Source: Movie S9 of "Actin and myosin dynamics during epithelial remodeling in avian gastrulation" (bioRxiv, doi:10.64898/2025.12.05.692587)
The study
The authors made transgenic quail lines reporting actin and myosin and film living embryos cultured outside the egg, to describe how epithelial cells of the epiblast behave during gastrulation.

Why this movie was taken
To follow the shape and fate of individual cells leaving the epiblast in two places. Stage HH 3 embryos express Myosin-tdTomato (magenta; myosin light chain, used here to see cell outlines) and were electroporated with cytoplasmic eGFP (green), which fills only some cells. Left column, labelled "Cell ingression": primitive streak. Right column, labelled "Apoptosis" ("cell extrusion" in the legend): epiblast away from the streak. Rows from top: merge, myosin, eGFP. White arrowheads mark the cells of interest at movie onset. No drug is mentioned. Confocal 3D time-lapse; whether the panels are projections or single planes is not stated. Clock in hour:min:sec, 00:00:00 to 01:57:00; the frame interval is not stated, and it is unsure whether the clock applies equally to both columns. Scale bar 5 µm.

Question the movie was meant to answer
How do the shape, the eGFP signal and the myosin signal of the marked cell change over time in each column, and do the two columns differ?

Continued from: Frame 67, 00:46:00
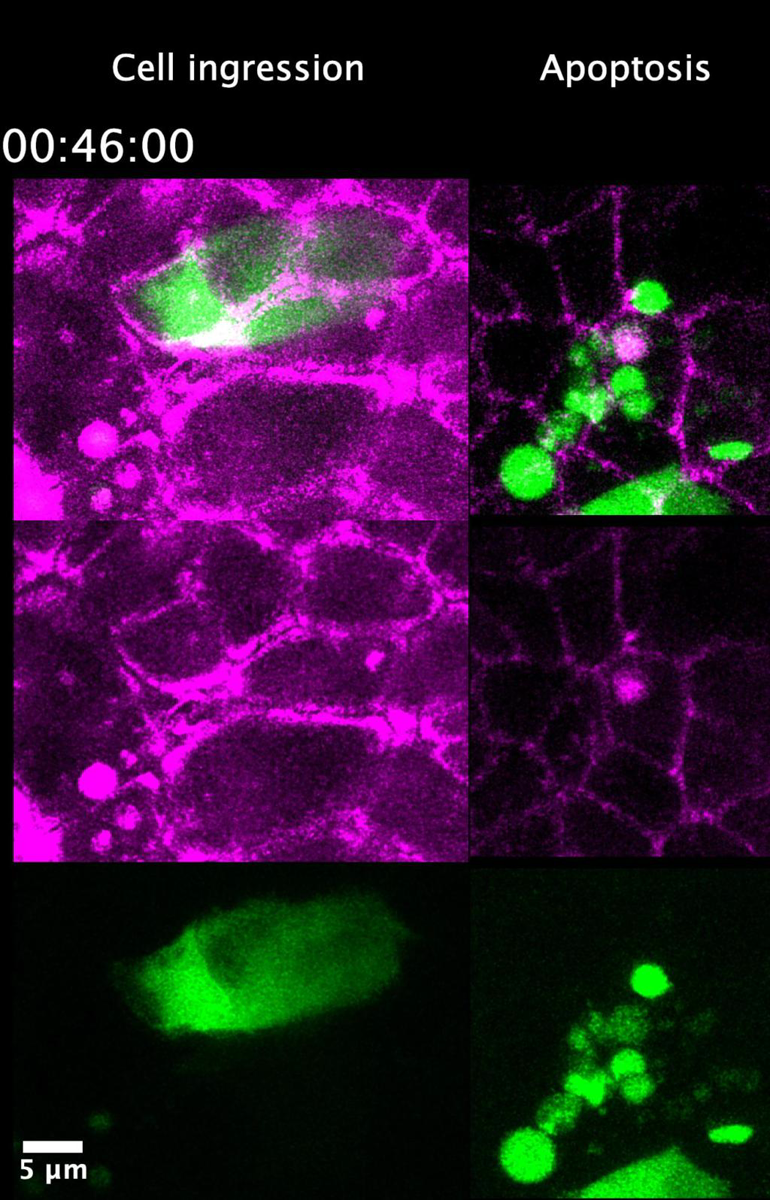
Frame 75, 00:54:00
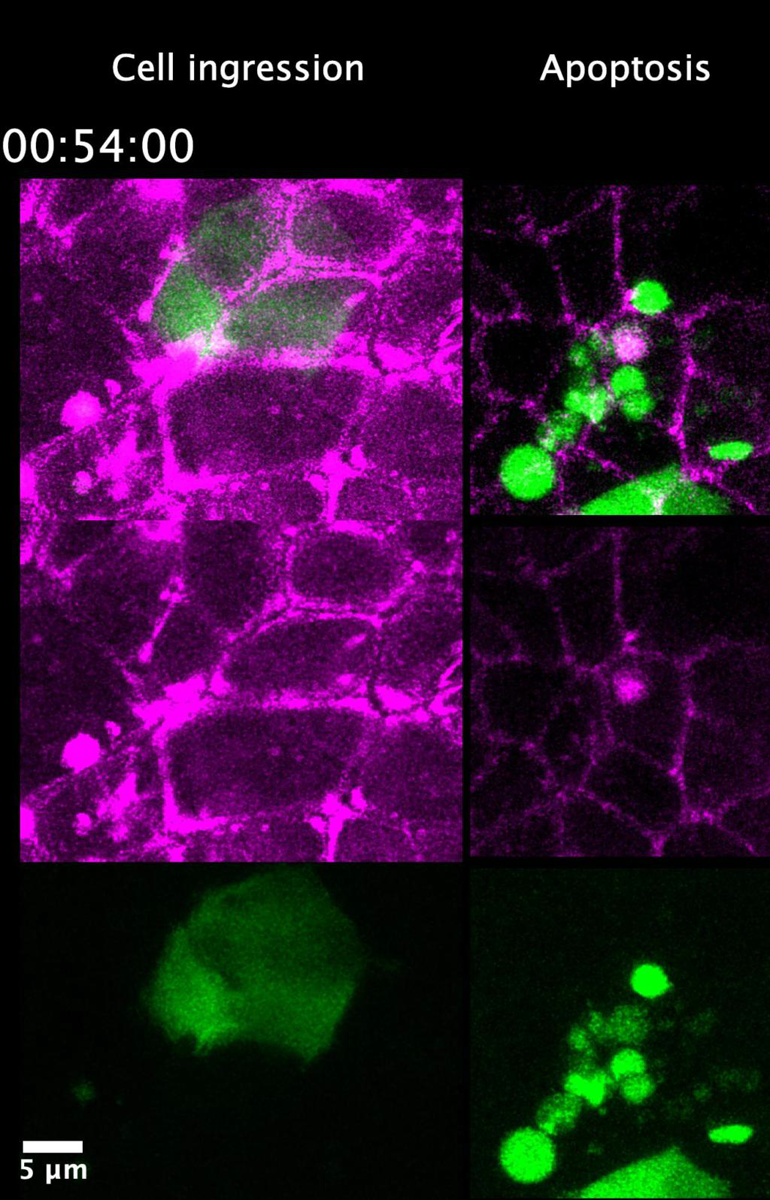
The streak cell now constricts its apex in earnest while its body stays spread beneath its neighbours. Between 00:46 and 00:51 the myosin outline shrinks from a wide quadrilateral to a small teardrop, losing roughly a third of its area and drawing toward the thick myosin node at its inner vertex. A medial myosin spot appears inside it at 00:51, so both junctional and medial contractility could contribute, although the spot is brief. By 00:53–00:54 constriction has slowed: the apex is a small triangle whose lower outer border has faded, either because that junction is loosening or because it has left focus.

Below, the body extends a pointed tip until about 00:51, then withdraws it and broadens into a polygonal sheet with fine spikes along its edge. The bright eGFP in the apex dims toward the level of the body, consistent with cytoplasm draining inward, though descent of the cell or bleaching could add to it. The cell remains intact, without blebs, unlike the apoptotic cell, whose column is still held on its last frame.

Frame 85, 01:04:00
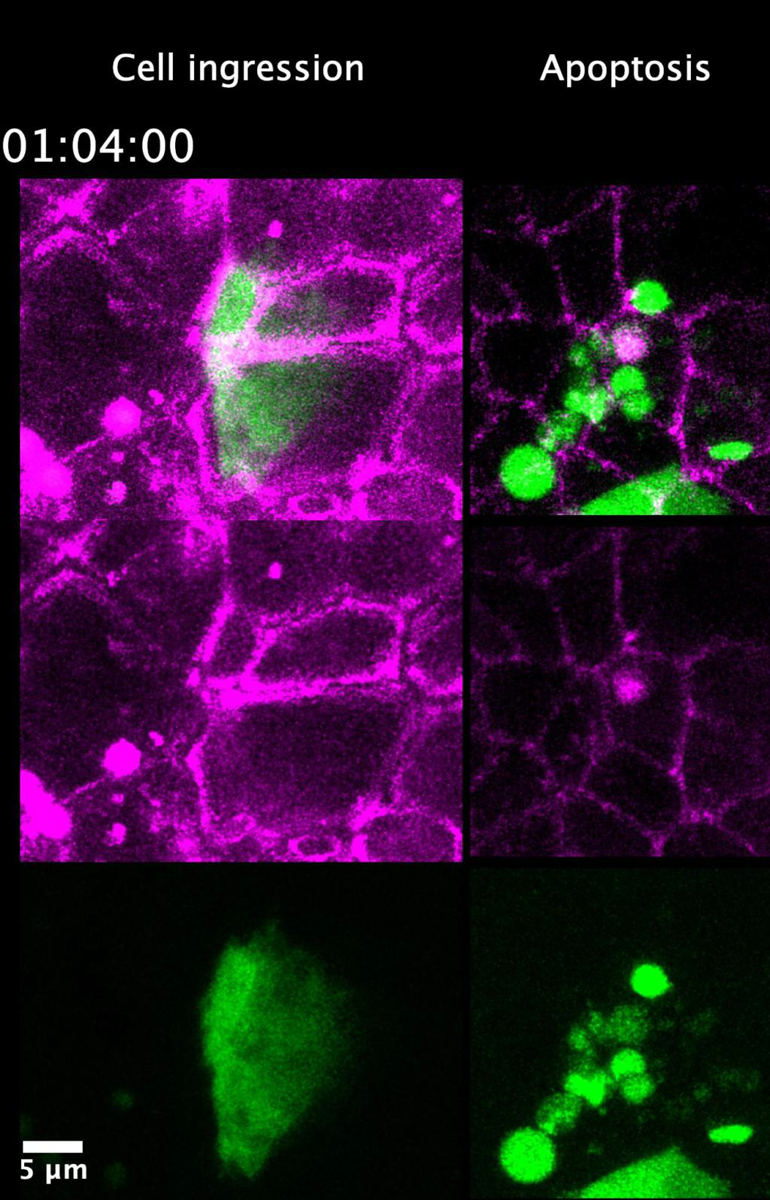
The streak cell reverses its commitment: it pulls its body from beneath one set of neighbours and sends it under another, while its apex narrows to a sliver but stays open. The broad sheet withdraws mostly between 00:56 and 00:57. Its edge blurs and the apex's faded outer border becomes distinct again in that same minute, so a small change in imaged depth may exaggerate the speed; the returning border also shows that the junction had not been permanently lost. A pointed process with fibre-like edges then crosses the myosin-rich junction below the apex, reaches the far side of the large neighbour by about 00:59, and fills into a wide lobe by 01:01–01:04. Retraction followed by spike-led filling suggests continued protrusive searching beneath the sheet.

The apex becomes a slender wedge by 01:01, with thick myosin along both flanks, then changes little. The myosin node thins into a band, probably as contacts lengthen or tension redistributes. A myosin spot persists inside the neighbour above from 01:01, perhaps medial apical actomyosin.

The body's eGFP brightens again, making bleaching a poor explanation for the earlier dimming. The apoptotic column is still held.

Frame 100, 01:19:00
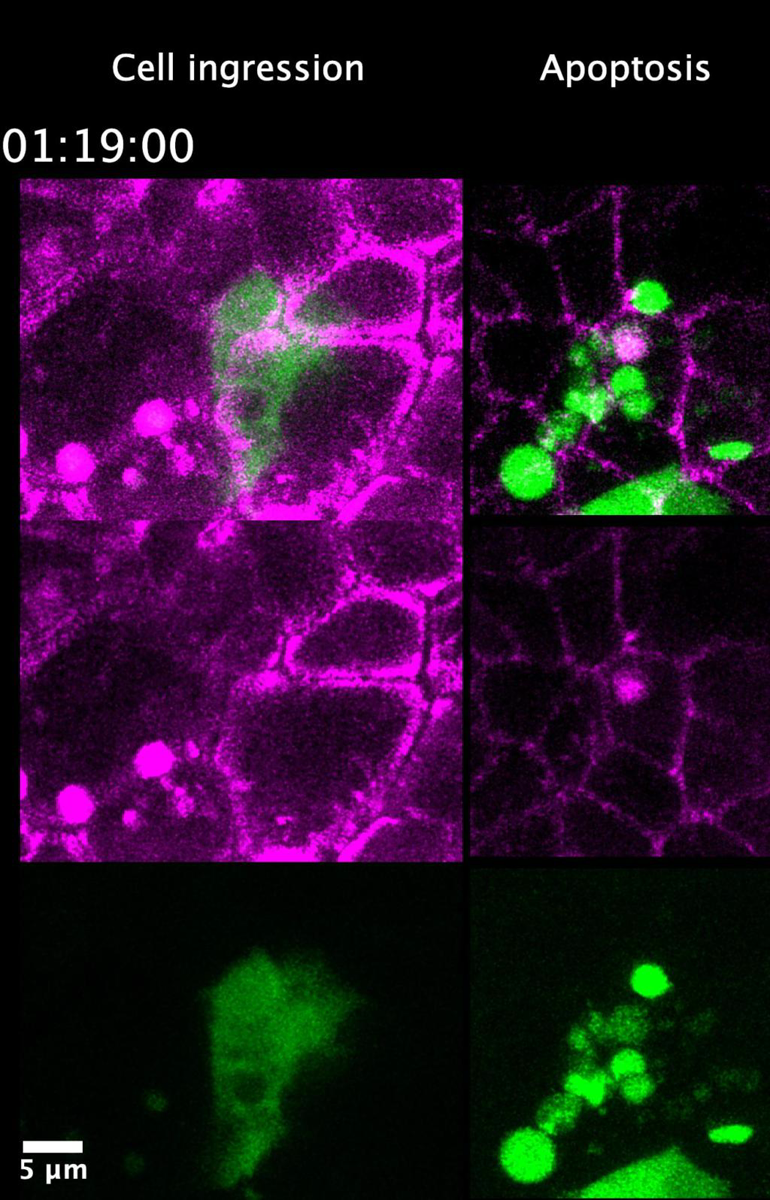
The streak cell's narrow apex stops shrinking for a while and then fades from view, so it is nearer to leaving the sheet but has not been seen to close. The wedge holds its area, with both flanks clear, to about 01:11. The outer myosin-rich flank then thins, is only a fragment by 01:14, and cannot be followed from 01:16. Myosin meanwhile gathers into a node at the inner vertex by 01:12–01:15, then dims. The flank could be disassembling, but myosin across the field also blurs from 01:13 and the large neighbour's border weakens at 01:16, so the apex may simply be leaving the imaged depth. A bright eGFP tip still marks its place.

That tip shrinks and evens out with the body, and the cell's total eGFP falls by about a third between 01:15 and 01:19, consistent with descent or inward cytoplasmic flow. The body spreads into a broad column until 01:16, then narrows to a tail, while a lobe extends beneath the upper neighbour. One or two round eGFP-free spots, perhaps vacuoles, appear without fragmentation. The apoptotic column is still held.

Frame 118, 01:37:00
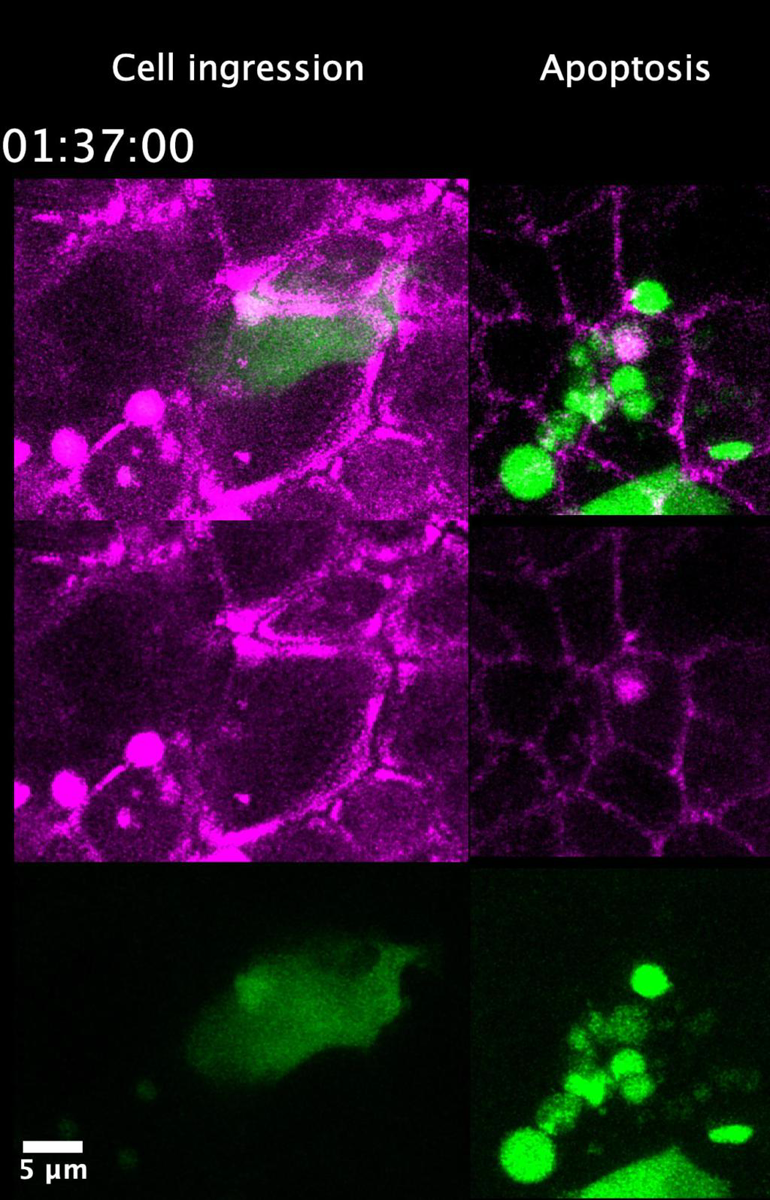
The streak cell has almost given up its place in the sheet: its apex draws down to a point while its intact body keeps moving beneath its neighbours. At 01:24–01:25 a small myosin-bounded loop is visible again around the eGFP nub, roughly a third the size of the apex at 01:10, so constriction rather than loss of the outline best explains the closure. The nub shrinks to about 01:28. By 01:31 myosin-rich foci mark the vertex there and a sharp junction leads away from it, so the neighbours have probably met over the cell. A small bright eGFP spot still coincides with the myosin node at 01:37, suggesting a constricted apical remnant or tether.

The body gathers and dims by 01:22, perhaps partly by dipping below the imaged depth, then fills much of the large neighbour's outline from 01:25 to 01:31. It next retracts from there and extends along the thickening myosin-rich junction, with a forked front reaching the far vertex by 01:37, probably crawling while still anchored. The earlier eGFP-free spot disappears and another forms near the front by 01:36, without fragmentation. The upper neighbour narrows too, perhaps beginning its own constriction. The apoptotic column is still held.

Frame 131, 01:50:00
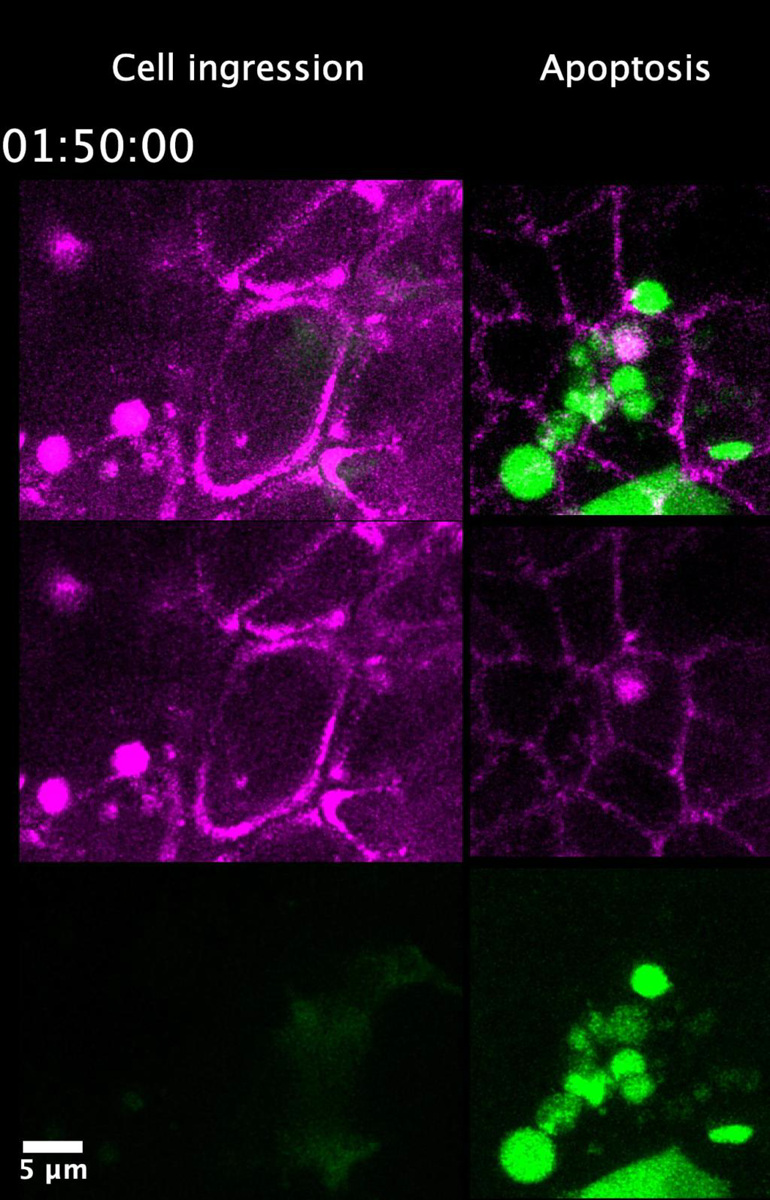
The streak cell now lets go of its last apical anchor and largely leaves the imaged layer, so ingression looks essentially complete. The small bright eGFP remnant stays at the myosin-rich vertex through 01:39, but by 01:41 it is gone and the trailing edge has pulled away, consistent with a tether being released or retracted.

The body then moves beneath neighbours on the far side of the large neighbour, away from its old apex. From 01:44 its eGFP fades, losing nearly nine-tenths by 01:50 and leaving only faint, spread patches, one with a spiky edge near a distant vertex. Myosin across the field falls by only about a tenth meanwhile, so descent explains the fading better than focus loss or bleaching alone, and the cell shows no apoptotic fragmentation. The eGFP-free spots in the body are probably vacuoles or gaps between protrusions.

Above it, the large neighbour gains a smooth, continuous myosin border and loses about a quarter of its apical area from 01:43, so it may be starting to constrict. The vertex narrows to a compact point, with no visible hole. The upper neighbour looks wider again, weakening my suggestion that it was constricting. The apoptotic column is still held.

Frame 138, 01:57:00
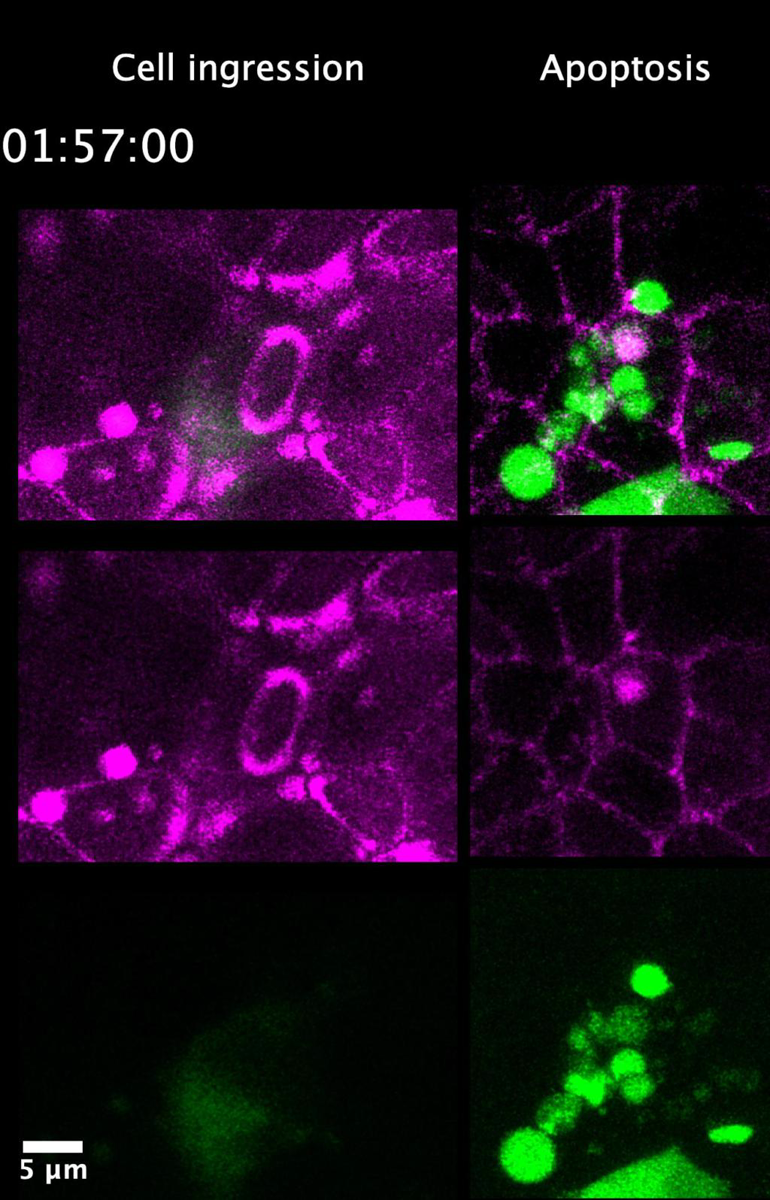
The streak cell, now detached, keeps migrating beneath the sheet, and the large neighbour above it speeds up its contraction. The cell's eGFP reaches its faintest at about 01:53, spreads forked arms under the neighbour's lower border by 01:54–01:55, then gathers by 01:56 into a broad mass on the side nearer its old apex. It brightens several-fold, though to only about a fifth of its 01:41 level. The cell therefore stays near the imaged depth, intact and without an apical outline, and ingression still looks complete.

The neighbour's myosin border contracts, mostly after 01:52, into a smooth oval of about a fifth of its 01:50 area. This suggests purse-string-like apical constriction, perhaps another ingression. However, the ring separates from adjacent junctions instead of visibly drawing them in, outlines elsewhere fade, and the deeper eGFP body brightens at the same time, so a section moving down through a domed cell remains possible, as do mitotic rounding or a cytokinetic ring seen end-on.

The apoptotic column is still held, so its fragments at 00:36 are the last that can be compared with this whole, motile cell.

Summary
Epiblast cells hold their place in the sheet through myosin-rich apical junctions. The movie shows two ways of losing that place. At the streak, the marked cell stayed whole and detached slowly. Its body sent spikes and lobes beneath neighbours from the first minutes, while its apex narrowed in steps: about a third of its area lost by 00:26, a plateau to 00:42 while it only changed shape, roughly another third lost by 00:51, a slender wedge by 01:01 that held to about 01:11, and a small loop at 01:24. Two small neighbours closed ahead of it, by about 00:46. A bright remnant stayed at a myosin-rich vertex until 01:39, and by 01:41 it was gone. The faint body then kept moving beneath the sheet to 01:57, so ingression looks complete.

Away from the streak, the marked cell stayed compact to 00:10. By 00:11 myosin filled its shrinking apex and the body blebbed; the myosin condensed to a focus and the cell fragmented. Neighbouring junctions converged without a visible hole, and by 00:26 the focus lay beside their shared vertex. From 00:36 this column is held on its last frame.

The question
The movie answers it partly: the two cells differ clearly, but depth and mechanism stay unresolved. The streak cell narrows its apex stepwise, bounded by thick junctional myosin that gathers at a vertex (00:39, 00:51, 01:31), with only brief medial spots. Stepwise, ratchet-like narrowing is also described in the mouse streak (PMC10171865). Its eGFP stays one continuous, protrusive body that finally fades (01:44–01:50) while myosin across the field falls little, so descent is likelier than bleaching. The apoptotic cell's myosin covers the whole apex and condenses into one round focus, and its eGFP breaks into rounded bodies (00:11, 00:21, 00:26). Apical, basal or engulfed fragments cannot be told apart without depth, so extrusion itself is not shown. One cell per column and an uncertain right-hand clock make the difference in speed provisional.

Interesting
1. The streak cell's body protrudes, retracts and switches direction beneath neighbours long before its apex closes (00:26, 00:39, 00:57–01:04). Motility may therefore begin before detachment. I am fairly confident of the order, less of the depth, although side views of another ingressing cell in the same study (Movie S10) show the body leaning beneath the surface on a thinning apical stalk. Membrane-labelled z-stacks, with Rac or Arp2/3 inhibited in single cells, would test whether protrusion aids exit.

2. Two small neighbours close before the marked cell, and the large neighbour's border shrinks from about 01:43 to a smooth oval by 01:57. One ingression might promote the next; in the mouse streak about half of cells leave in pairs or small groups (PMC10171865). Confidence is moderate for the pair, low for the large cell, where mitotic rounding or a changing section is possible. Longer imaging with a chromatin marker, then laser ablation of single apices, would test this.

3. The dying cell's myosin fills its own apex, then condenses into a focus that coincides with a round eGFP body, parts from the junctional vertex (00:26) and lies inside a neighbour's outline by 00:35. It is probably the cell's own remnant, perhaps engulfed; confidence is fairly high for origin, low for engulfment. Mosaic myosin labelling, a caspase reporter and a phagosome marker would test both.

